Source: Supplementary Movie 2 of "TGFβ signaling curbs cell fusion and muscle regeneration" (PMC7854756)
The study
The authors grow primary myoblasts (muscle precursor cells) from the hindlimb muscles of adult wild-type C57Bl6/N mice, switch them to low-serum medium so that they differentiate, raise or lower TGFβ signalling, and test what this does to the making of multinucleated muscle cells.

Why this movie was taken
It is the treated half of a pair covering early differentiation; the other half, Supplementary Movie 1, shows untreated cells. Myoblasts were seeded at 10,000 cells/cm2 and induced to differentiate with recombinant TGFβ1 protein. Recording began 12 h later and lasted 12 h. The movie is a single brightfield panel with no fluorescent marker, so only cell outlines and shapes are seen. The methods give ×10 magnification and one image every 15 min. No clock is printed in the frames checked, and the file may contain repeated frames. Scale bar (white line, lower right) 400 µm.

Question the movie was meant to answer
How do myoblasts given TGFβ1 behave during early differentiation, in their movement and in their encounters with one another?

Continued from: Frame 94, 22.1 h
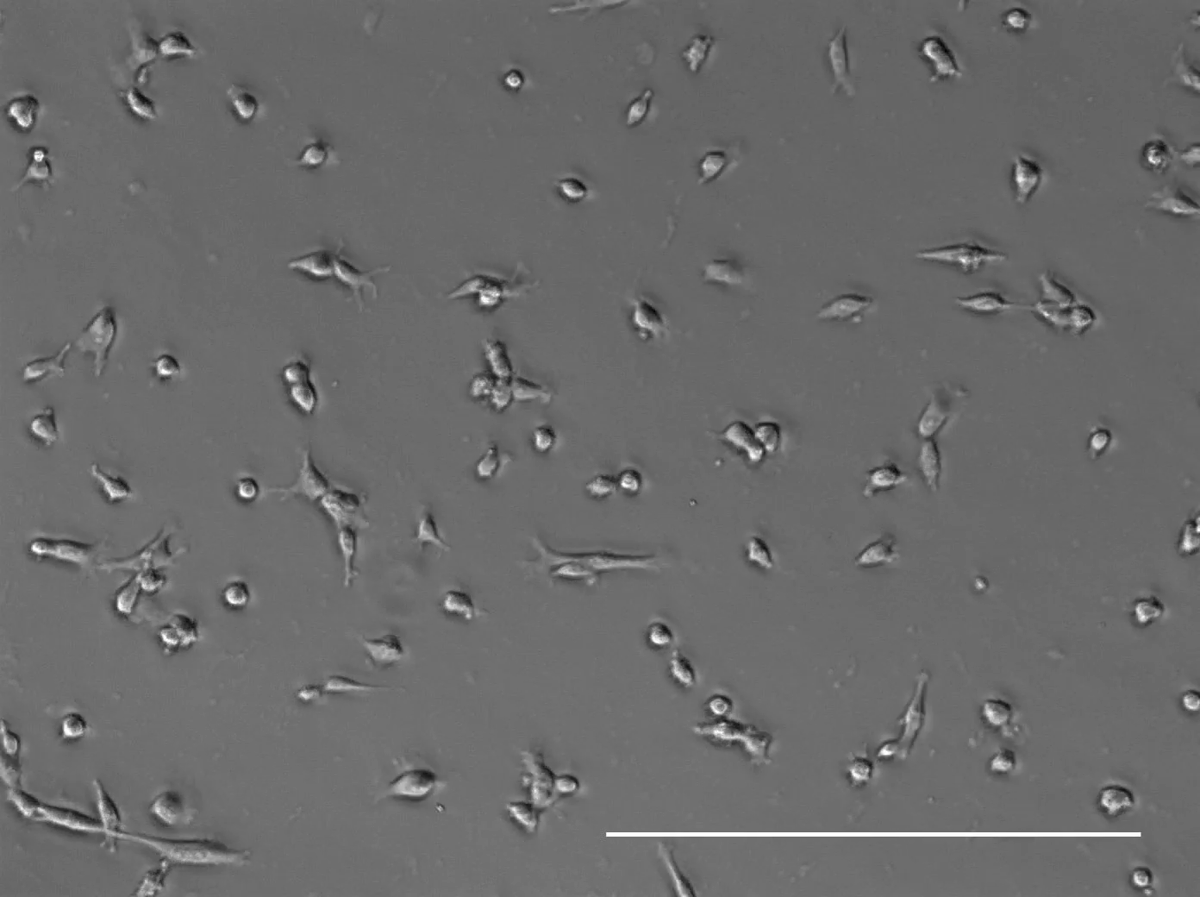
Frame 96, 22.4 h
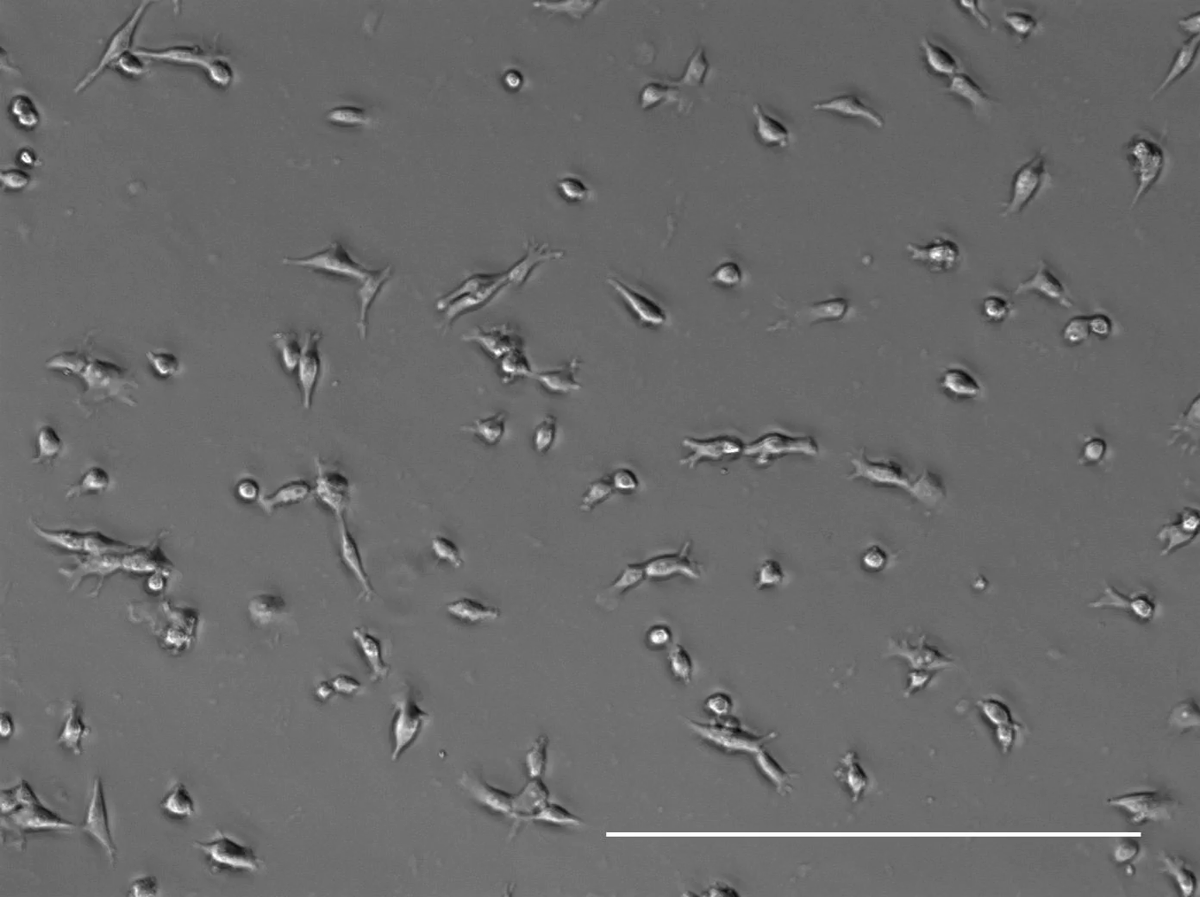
Several compact groups of TGFβ1-treated myoblasts open into aligned cells, so polarisation and adhesion can still happen together late in the recording. On the left, a tapered cell and a neighbouring branched cluster are replaced by a side-by-side bundle about 105 µm long. Left of centre, a crowded pair about 70 µm across gives way to an oblique bundle of about 105 µm, and a compact doublet to two parallel spindles. Boundaries between bodies remain in all three, favouring adhesion along a shared axis over merger.

In the left-hand assembly, the lowest cell stretches from about 40 to 70 µm on a thin neck while the body above it rounds up, so traction is probably loading that junction again.

Turnover continues: the lower-left chain is reduced to an edge cluster touching an upright spindle, the central spindle gives way to a shorter pair with a visible junction, and the upper-right spindle is lost, with only a compact ruffled cell nearby.

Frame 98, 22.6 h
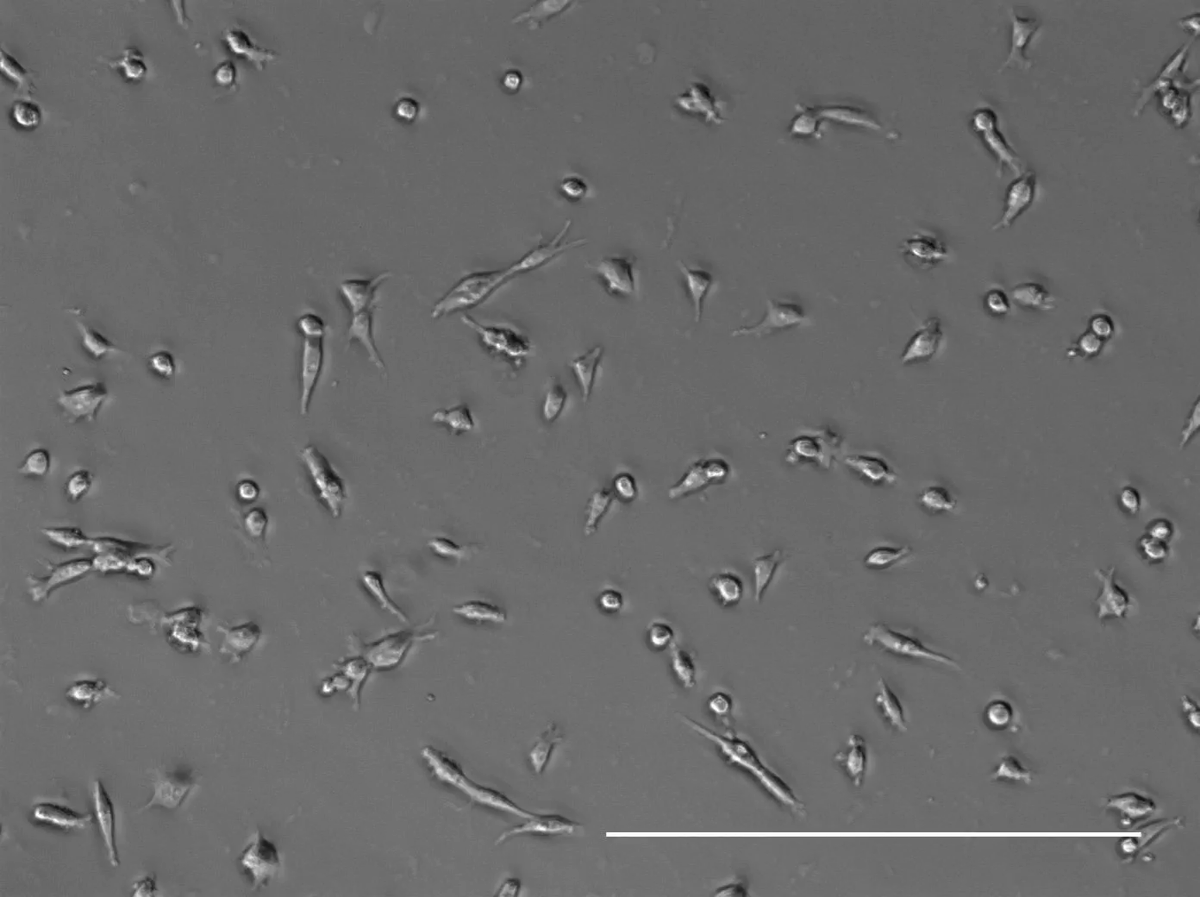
Traction now breaks some junctions between the TGFβ1-treated myoblasts and draws other adhering cells into line. In the left-hand assembly the thin neck loaded at 22.4 h has failed: an isolated body of about 60 µm, a persistent rounded cell and a compact neighbour remain, and a short spindle below may be the detached cell, contracted.

The oblique bundle left of centre instead slides from side by side to nearly end to end, lengthening from about 105 to 135 µm, with a waist still marking two bodies. The left bundle splays at one end while its cells stay attached at the other.

At lower centre, a branched cluster gives way to a smooth form of about 100 µm, with a distinct spindle at its lower end. Fusion is possible, but earlier smooth forms came apart. A neighbouring aligned group lengthens from about 95 to 115 µm, also still waisted. Meanwhile, the elongated cells at upper left give way to compact ones, so polarity remains short-lived in many cells.

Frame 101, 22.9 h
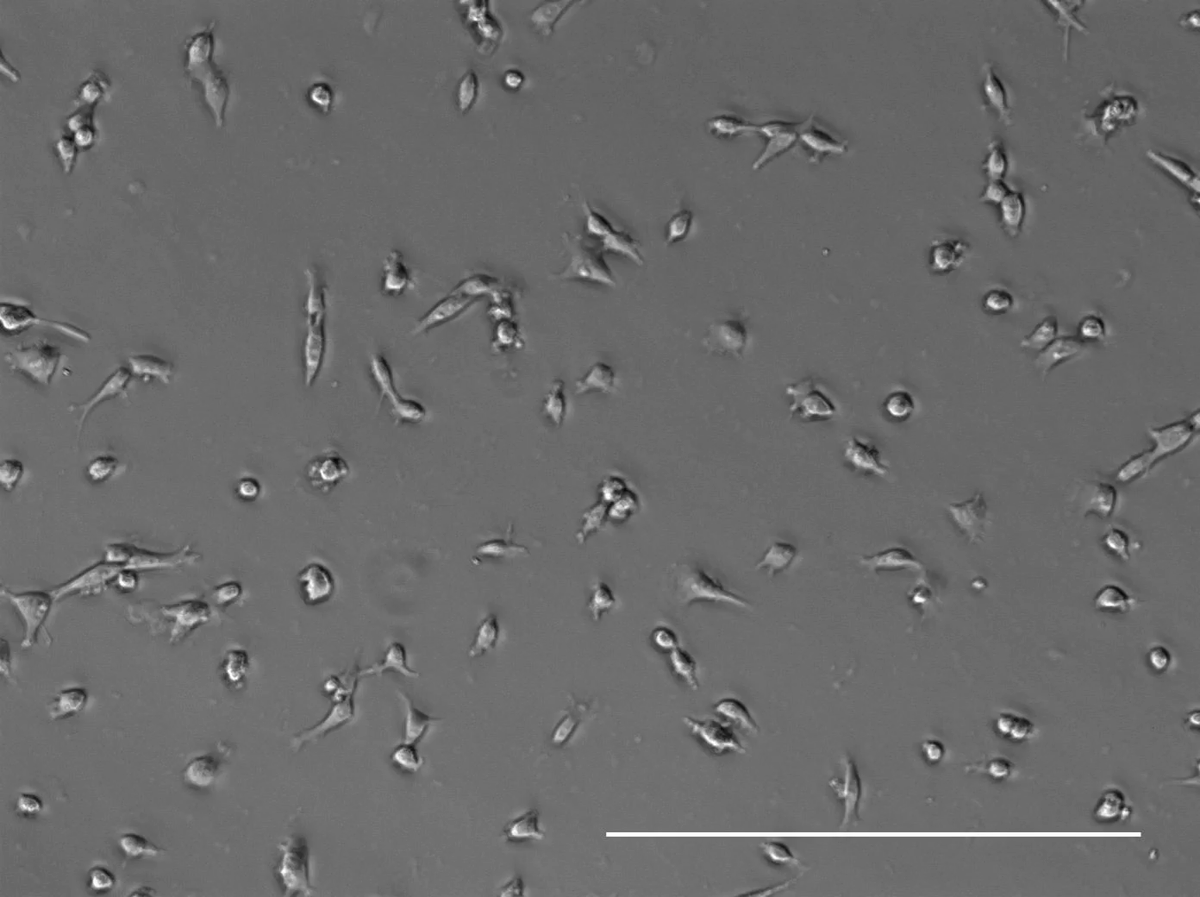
The TGFβ1-treated myoblasts sustain one multicellular contact by sliding along one another, while most other aligned groups collapse within one image interval, roughly 11 min. The left bundle draws out from about 100 µm to roughly 150 µm by 22.9 h, its lowest member spreading at the field's edge and staying joined by a narrow link. Visible waists suggest that adhesions are bearing traction rather than that membranes have merged.

The smooth lower-centre form is gone by 22.7 h, with only compact cells in its place, so lasting fusion there is unlikely. The aligned group beside it also shortens to compact cells. The oblique bundle left of centre folds at 22.7 h into short, overlapping bodies against ruffled neighbours, then two bodies line up there again by 22.9 h, possibly the same pair re-extending.

Near the former left-hand assembly, a small cell bridges a flattened cluster and a long spindle at 22.7 h, but this link is lost by 22.9 h, probably through traction or retraction. Above it, a spindle capped by a rounded cell becomes an end-to-end pair about 85 µm long, still with a visible junction.

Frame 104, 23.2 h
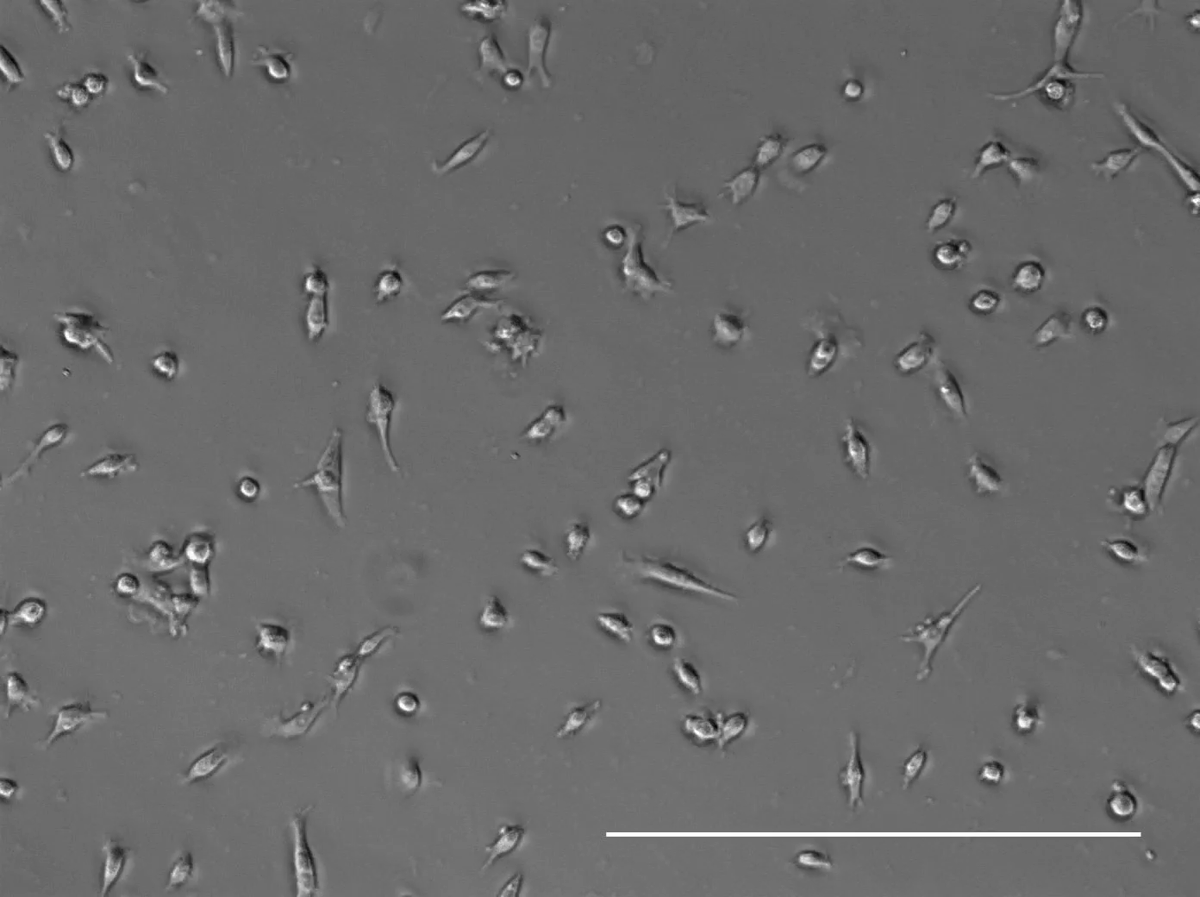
The one multicellular contact that TGFβ1-treated myoblasts had sustained now fails, so the sliding bundle noted at 22.9 h did not mature into stable alignment. It first recruits neighbours: by 23.1 h the string bends into an arch about 200 µm long, with a downward arm reaching the ruffled cell below. By 23.2 h the long link toward the field's edge is lost, leaving a compact ring of distinct bodies about 75 µm across. Probably an overloaded junction gave way and actomyosin contraction pulled the remaining cells together.

Single cells still polarise without obvious partners. A central spindle lengthens from about 60 to 95 µm, and a rounded, ruffled cell on the left spreads by 23.1 h and becomes a branched form about 75 µm long. If this is the same cell, such rounding need not mean dying.

Below it, a small cluster opens into a three-bodied chain of about 120 µm, its narrow waists again favouring adhesion over fusion. Meanwhile, the upper-right chain breaks into compact cells.

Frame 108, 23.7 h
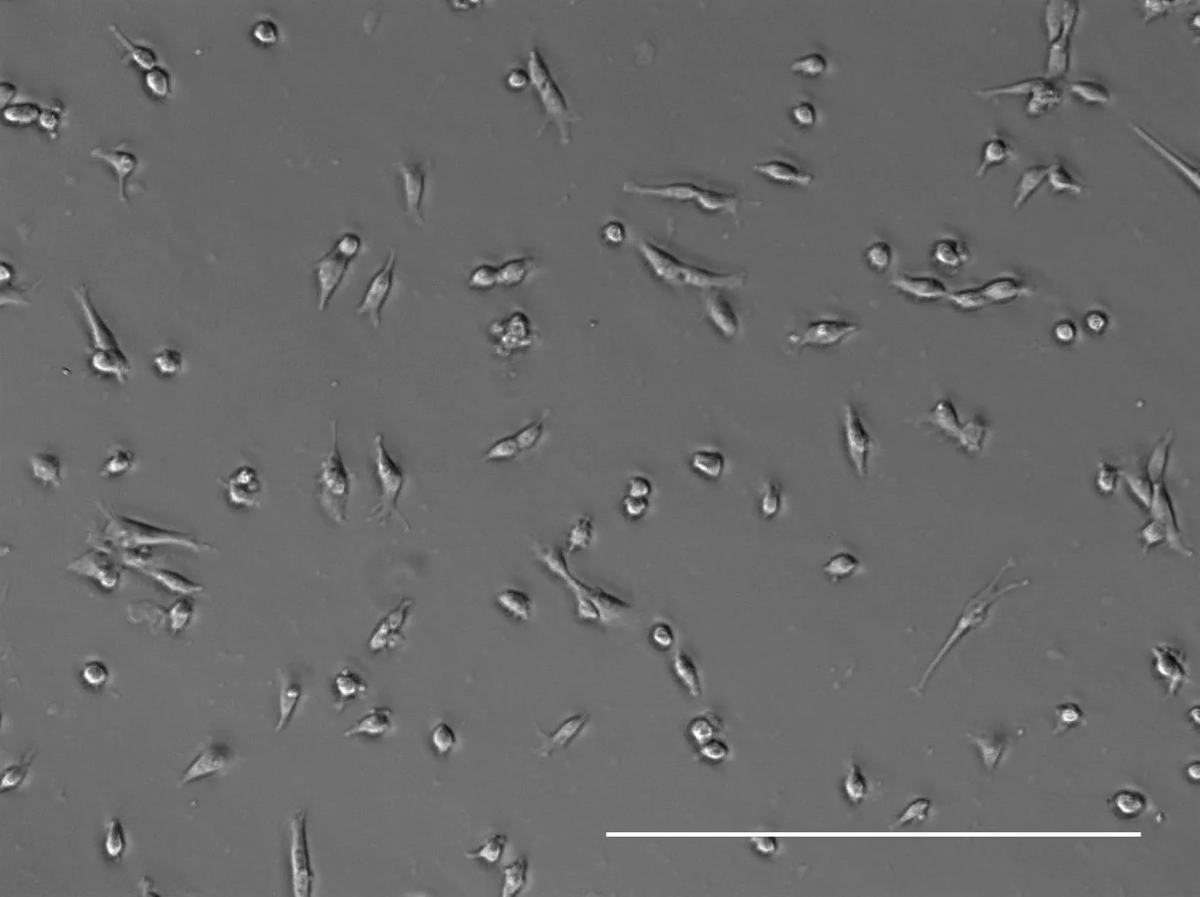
The TGFβ1-treated myoblasts that contracted into a ring now respread without all letting go, so contraction did not end their capacity to polarise. By 23.5 h its rounded bodies flatten behind broad lamellae. By 23.7 h two distinct spindles, about 85 and 55 µm long, fan out from a shared base, and a ruffled cell lies apart below. Renewed actin protrusion and substrate adhesion probably drive this; the separate outlines do not suggest fusion.

Single-cell elongation also continues. A branched cell at lower right lengthens steadily from about 80 to 120 µm in open substrate, and the branched cell on the left apparently loses its side arm while keeping its long axis, as if one polarity axis had won.

Stability remains uneven: the central spindle is lost by 23.5 h, and the three-bodied chain shortens, then leaves a compact pair. At upper right, three cells join by 23.5 h and remain a waisted chain of about 100 µm.

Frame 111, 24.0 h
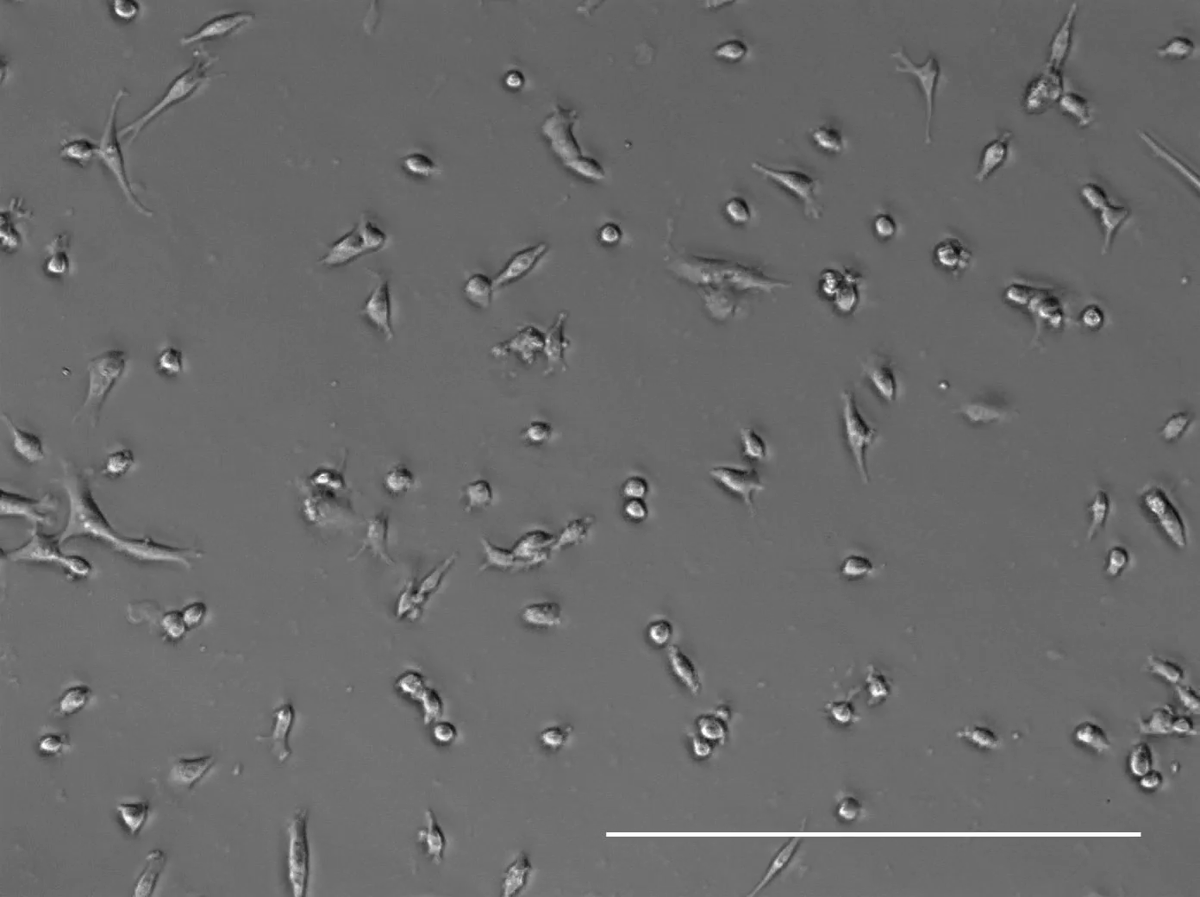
The TGFβ1-treated myoblasts end the recording still mostly as separate, small cells: they move, polarise and touch readily, but few contacts last. In the left-hand group, the two fanned spindles do not persist. By 23.9 h two bodies lie in line, and by 24.0 h a smooth, curved form of about 120 µm tapers away from a broad base, with distinct neighbours beside it. Fusion is possible, but earlier smooth forms separated and there is no later frame to test this one.

At the centre, a spindle and an oval cell meet by 23.9 h and give way to a flattened body of about 95 µm with a broad lamella, probably spreading or overlapping cells. At upper left, two long spindles touch.

The lower-right branched cell instead shortens to about 60 µm at 23.9 h and is gone by 24.0 h, while the upper-right chain becomes compact.

Overall, motility and contact persist under TGFβ1, and stable alignment is scarce. Untreated cells over the same hours also move and break contacts this readily and form no obvious myotubes, so neither feature shows a TGFβ1 block. These hours come too early to tell a limit on merger from reduced commitment.

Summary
Myoblasts leaving growth conditions normally polarise, crawl, adhere and align before Myomaker and Myomerger join their membranes. In other work, SMAD3 blocks MyoD-driven transcription and TGFβ changes myoblast actin (PMC3306299), while in C2C12 cells TGFβ/SMAD2/3 signalling restrains fusion more than differentiation (PMC7854724). Under TGFβ1 here, the early steps run but rarely become stable. At 12.0 h most cells are separate and small. Through 16.0 h they move and touch often, while a few lengthen to 170 µm or more. These forms are then lost, by 16.1 h for one spindle and by 18.2 h for the long lower-edge cell, which probably contracted. From about 19 h some groups last longer: a side-by-side bundle persists, with partners changing, from 19.2 h to about 20.1 h. Cells then repeatedly form chains, stretch them and let go, probably because traction exceeds junction strength. The strongest merger candidate, at 21.6 h, separates by 21.8 h. At 24.0 h there are still no obvious myotubes. Cell identity between images is often uncertain, so contact lifetimes are estimates. The file holds 65 distinct images, about 11 min apart if it covers 12 h; at the stated 15 min, every duration would be about a third longer.

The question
TGFβ1-treated myoblasts remain motile, and they meet readily as pairs, chains and bundles (16.4, 20.3 and 22.4 h). Most contacts end within an hour, and waists or boundaries usually separate the bodies. No convincing lasting fusion appears by 24.0 h, although the last smooth form could not be followed. The untreated movie looks much the same: its cells move and change shape as much from image to image, about half of the long forms are lost by the next image in both, and neither culture has obvious myotubes. Brief contacts and the lack of myotubes are therefore features of this early stage, not evidence of a TGFβ1 block, and TGFβ1 does not visibly impair movement or encounters. The pair part later: from 36 h untreated cells become long and aligned, whereas treated ones stay mostly short. TGFβ1 thus probably acts after contact, on commitment, adhesion or merger; nuclear, membrane and myogenin markers are needed to choose.

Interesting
First, spindles lengthen for an hour or more, then vanish between images (16.0–16.1 h). Adhesions may fail under contraction: a compact cell trailing a tail lies where the lower-edge cell had been at 18.2 h. Confidence is moderate. Frequent imaging of LifeAct and paxillin, with or without a ROCK or myosin inhibitor, would test this.

Second, cells exchange partners within a group that stays together (19.3–20.1 h) and respread after contracting into a ring (23.2–23.7 h). Their junctions may grip yet slide, without maturing enough to fuse. Confidence is moderate for the behaviour, low for the mechanism. Labelled M- and N-cadherin and mixed two-colour cells would show junction turnover and any cytoplasmic mixing.

Third, treated cells do not become more elongated: the share of clearly elongated objects goes from about 19% in the first third to 16% in the last, while in the untreated movie it rises from about 21% to 26%. One treated cell near the upper edge stays round and within about 10 µm of the same place from 16.4 to 24.0 h, and another probably divided at 13.7–14.3 h. Reduced or delayed commitment, with a mix of cycling, quiescent-like and failing cells, would explain this. Confidence is low, because this is one field each and the untreated movie changes contrast. EdU, Pax7, myogenin and a caspase reporter in several fields would test it.

